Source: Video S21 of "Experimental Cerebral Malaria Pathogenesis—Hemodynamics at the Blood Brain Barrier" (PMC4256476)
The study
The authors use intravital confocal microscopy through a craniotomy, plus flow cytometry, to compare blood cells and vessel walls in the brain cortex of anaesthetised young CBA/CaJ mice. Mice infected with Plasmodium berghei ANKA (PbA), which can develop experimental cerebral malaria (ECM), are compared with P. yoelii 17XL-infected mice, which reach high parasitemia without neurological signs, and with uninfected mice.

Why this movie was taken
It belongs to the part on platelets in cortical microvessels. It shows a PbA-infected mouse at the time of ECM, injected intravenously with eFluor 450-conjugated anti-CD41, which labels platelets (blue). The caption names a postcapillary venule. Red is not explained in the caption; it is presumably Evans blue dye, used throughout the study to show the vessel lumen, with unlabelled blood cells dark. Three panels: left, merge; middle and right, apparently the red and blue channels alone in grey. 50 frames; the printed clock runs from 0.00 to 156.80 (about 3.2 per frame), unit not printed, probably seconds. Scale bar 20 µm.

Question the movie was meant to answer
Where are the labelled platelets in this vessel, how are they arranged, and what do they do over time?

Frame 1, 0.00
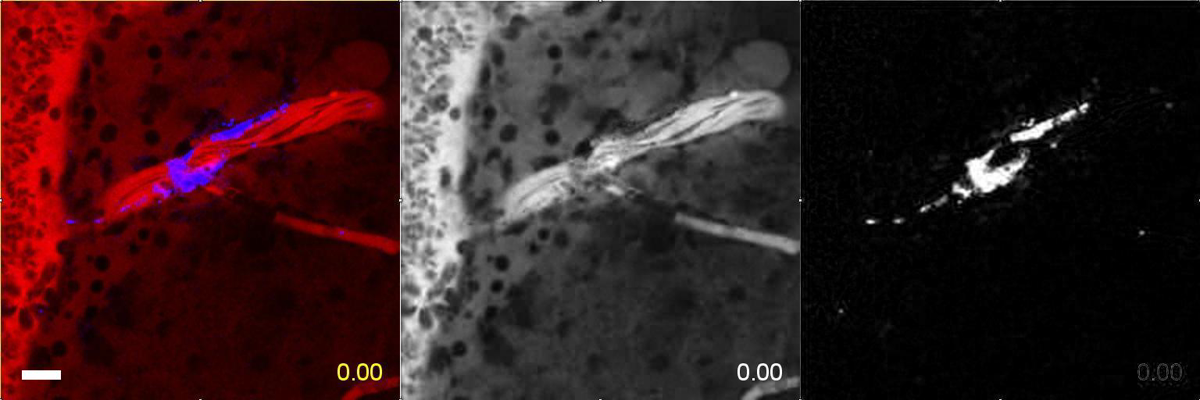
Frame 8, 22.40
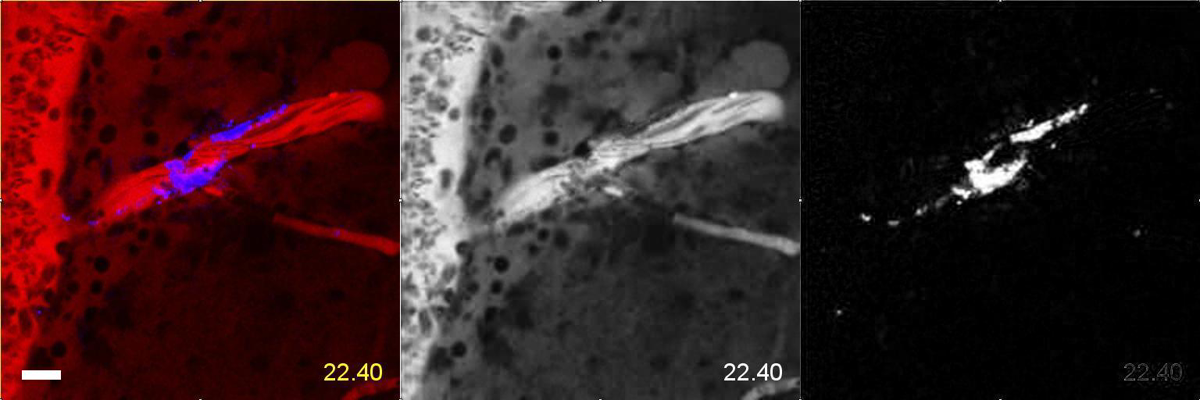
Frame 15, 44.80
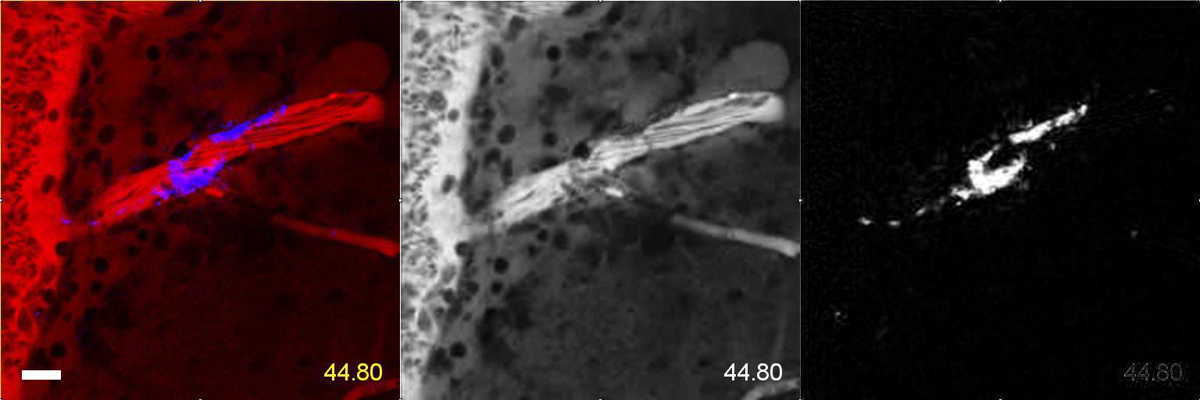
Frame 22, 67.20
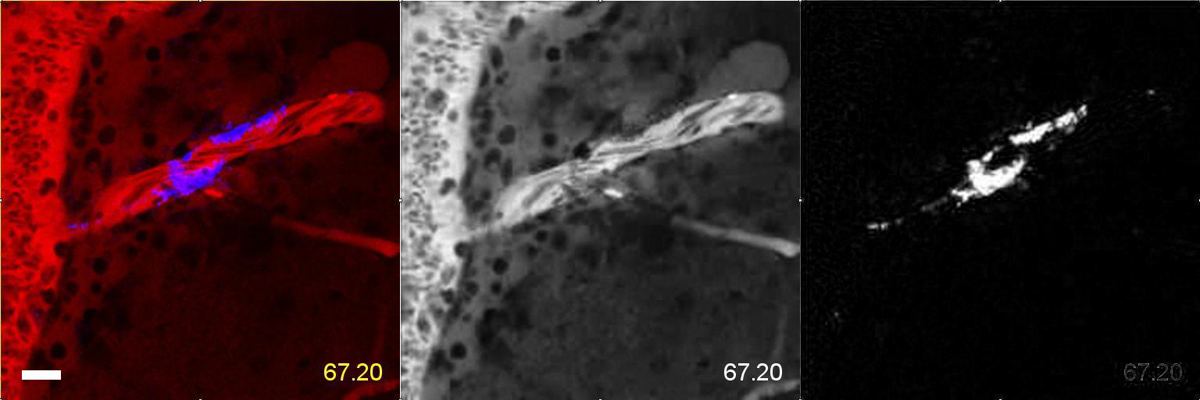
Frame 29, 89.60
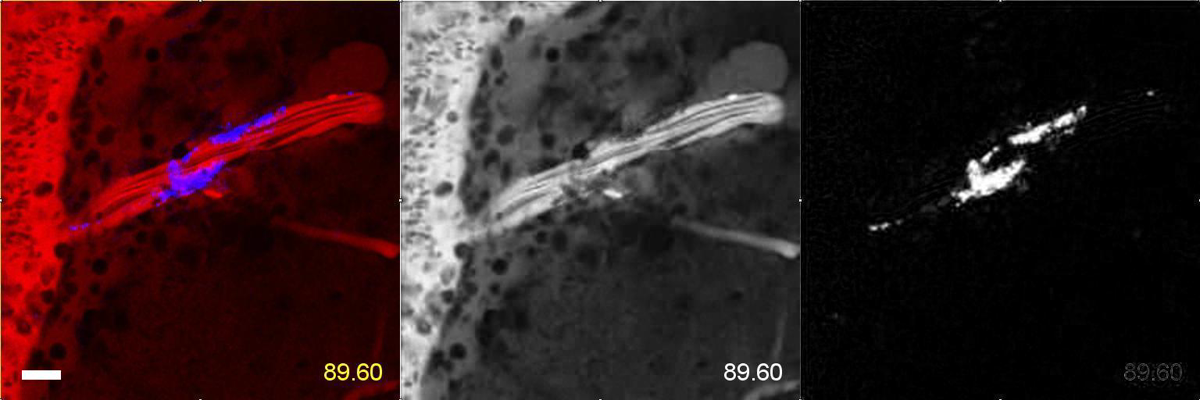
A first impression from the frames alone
Loosely tethered platelets swing, slip about 9 µm toward the large vessel, then leave together while the main mass holds. Seen: the outer CD41 spot swings by a few micrometres. At frame 16 its neighbour jumps toward it, the two stay paired, and both are gone by frame 39 without replacement. The mass and wall patch do not move. Established: platelets can hang on flexible von Willebrand factor strands or membrane tethers and move in steps under flow. Inference: one deposit contains two adhesion states, a firm core and a weak downstream tail that sheds pieces. An elongated CD41 signal in the large vessel in frame 39 only may be the released piece. Such shedding could seed downstream vessels in ECM.

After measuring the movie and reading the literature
Platelet string swings, slips, then loses its end
In one brain venule of one mouse with cerebral malaria, the loose end of a string of platelets swung back and forth, one bead slid about 9 µm along it, and about 70 clock units (probably seconds) later the end vanished within one frame interval, in the same frame that the brightest free platelet clump of the movie appeared in the adjoining vessel.

What cannot be tested comes first. VWF and fibrin were not labelled, the movie is one optical plane, and the other two platelet movies opened are z-stacks. Everything here is one string in one mouse, with one slide and one loss.

The venule holds a large platelet mass from which a row of platelet beads trails to its mouth on a larger vessel. The authors report the string but, in what I read, not what its end does.

The observation holds. In frames 1-15 two outer beads and the inner segment moved 3-4 µm back and forth together (rank correlations 0.92-0.95), while nearby tissue moved under 0.6 px. Dark gaps separate the beads, so I infer an unlabelled flexible link. Against a single continuous link, the outer and inner parts stop moving together after frame 16 (0.34).

At frame 16 the second bead moved 8.7 µm outward and stopped beside the first. Brightness was about 12.3k before and 13.3k after, which favours a slide over loss and replacement. The pair then moved back toward the mass, so it was still held.

Between frames 38 and 39 the end piece vanished in one step, z=-7.4 where the next largest step is -2.8, and stayed away for 12 frames. Inner string, mass and mouth showed no step, bead A did not blur beforehand, and a static spot kept its brightness. The focus does drift slowly and the beads had faded, but detachment is much the better explanation (about 88%).

In that same frame the brightest of 14 passing objects lies in the large vessel, 10.2k against 11.0k in the tail one frame before. Several results weaken the link. Objects pass in 14 of 50 frames. A 6.7k object at frame 14 had no lasting tail loss with it. The wall patch also has its largest drop at frame 39 (z -2.4). Flow direction there is unknown. I put 55% on the object being the lost piece.

The interpretation is partly supported: the mass stays while the tail moves and goes. 'Two adhesion states', a VWF tether and seeding of other vessels are untested.

The nearest opened work is PMC4876317, with platelet strings of measurable lifetime in injured mesenteric venules, and PMC10636186, with mobile emboli in another cerebral malaria model. What remains new is one direct record in an ECM brain venule of a bead sliding and the end being lost: a new case of a known kind. Fast volumetric imaging with labelled VWF and fibrin would decide it.

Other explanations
1) Tail left the focal plane (about 10%). For: real slow depth drift and fading; the tail could flick up or down in one step. Against: no step in mouth red, mass or inner string; no broadening of bead A; static spot unchanged; no return in 12 frames.
2) Frame-39 object is unrelated, or came from elsewhere (about 45%). For: passing objects occur in 14 of 50 frames, so some object would share the loss frame by chance 28% of the time; a 6.7k object at frame 14 came with no clear tail loss (z -2.0, not followed by a lasting fall); the wall patch has its largest drop, z -2.4, in the same frame; flow direction unknown; catching a moving piece at this frame interval is lucky. Against: it is the brightest in the film (1 in 50 for that, chosen afterwards) and its signal is within about 10% of the tail's at frame 38.
3) Frame 16 was loss plus a new arrival, not a slide (about 15%). Against: conserved signal, remnant at B's place, no free object in frame 16. The gap between frames hides the path.
4) Sample motion or compression (<2%): drift too small.
5) Anti-CD41 antibody altering platelet adhesion: cannot be excluded; changes cause, not event.

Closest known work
Nearest: PMC4876317 (opened passages): platelet-decorated VWF strings in mouse mesenteric venules after FeCl3, with platelets per string and string lifetime measured. Same: platelet strings in live venules that end. Differs: chemical injury, gut vessels, not malaria.
PMC10636186 (opened passages): intravital P. chabaudi cerebral malaria, mobile fibrin(ogen) emboli at day 3, occlusive thrombi at day 7. Same: flowing emboli in live brain vessels. Differs: fibrin label, other model; release from a platelet string not in the passages read.
PMC4256476 (source, opened passages): same string, described only as present.
PMC3486917 (opened passages): same group, marginalized platelets in ECM; no string or detachment passage found.
PMC8652131 (opened passages): VWF strings recruiting platelets, in vitro flow.
PMC2652105 (opened passages): ultra-large VWF and ADAMTS13 inhibition in severe malaria, patient plasma.
PMC5987620 (opened passages): thrombi in P. chabaudi malaria; its references list Bridges 2010 (platelet-decorated VWF strings) and O'Regan 2016 (VWF in ECM), neither of which I read.
PMC2118233: not in the collection.
Left as new: one in-vivo record, in an ECM brain venule, of a bead sliding along such a string and the end being lost.

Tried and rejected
Flow change as cause of the swing: red-cell streak angle did not track bead A (rho 0.20, p 0.24; frames 1-15 rho -0.25, p 0.36). Flow direction in the large vessel from cell shape and clear-plasma zone: not decidable. Loss of the tail opening the venule mouth: mouth red has no step at frame 39 (z 0.2). Free fragment at frame 16: none. Other transients as earlier shed pieces: none of the nine tested frames with objects before 39 shows a lasting tail loss. Three-part shape match of tail and object: looked suggestive, but peak finding resolves only a body and one satellite, so dropped. Defocus as cause of loss: no broadening of bead A.

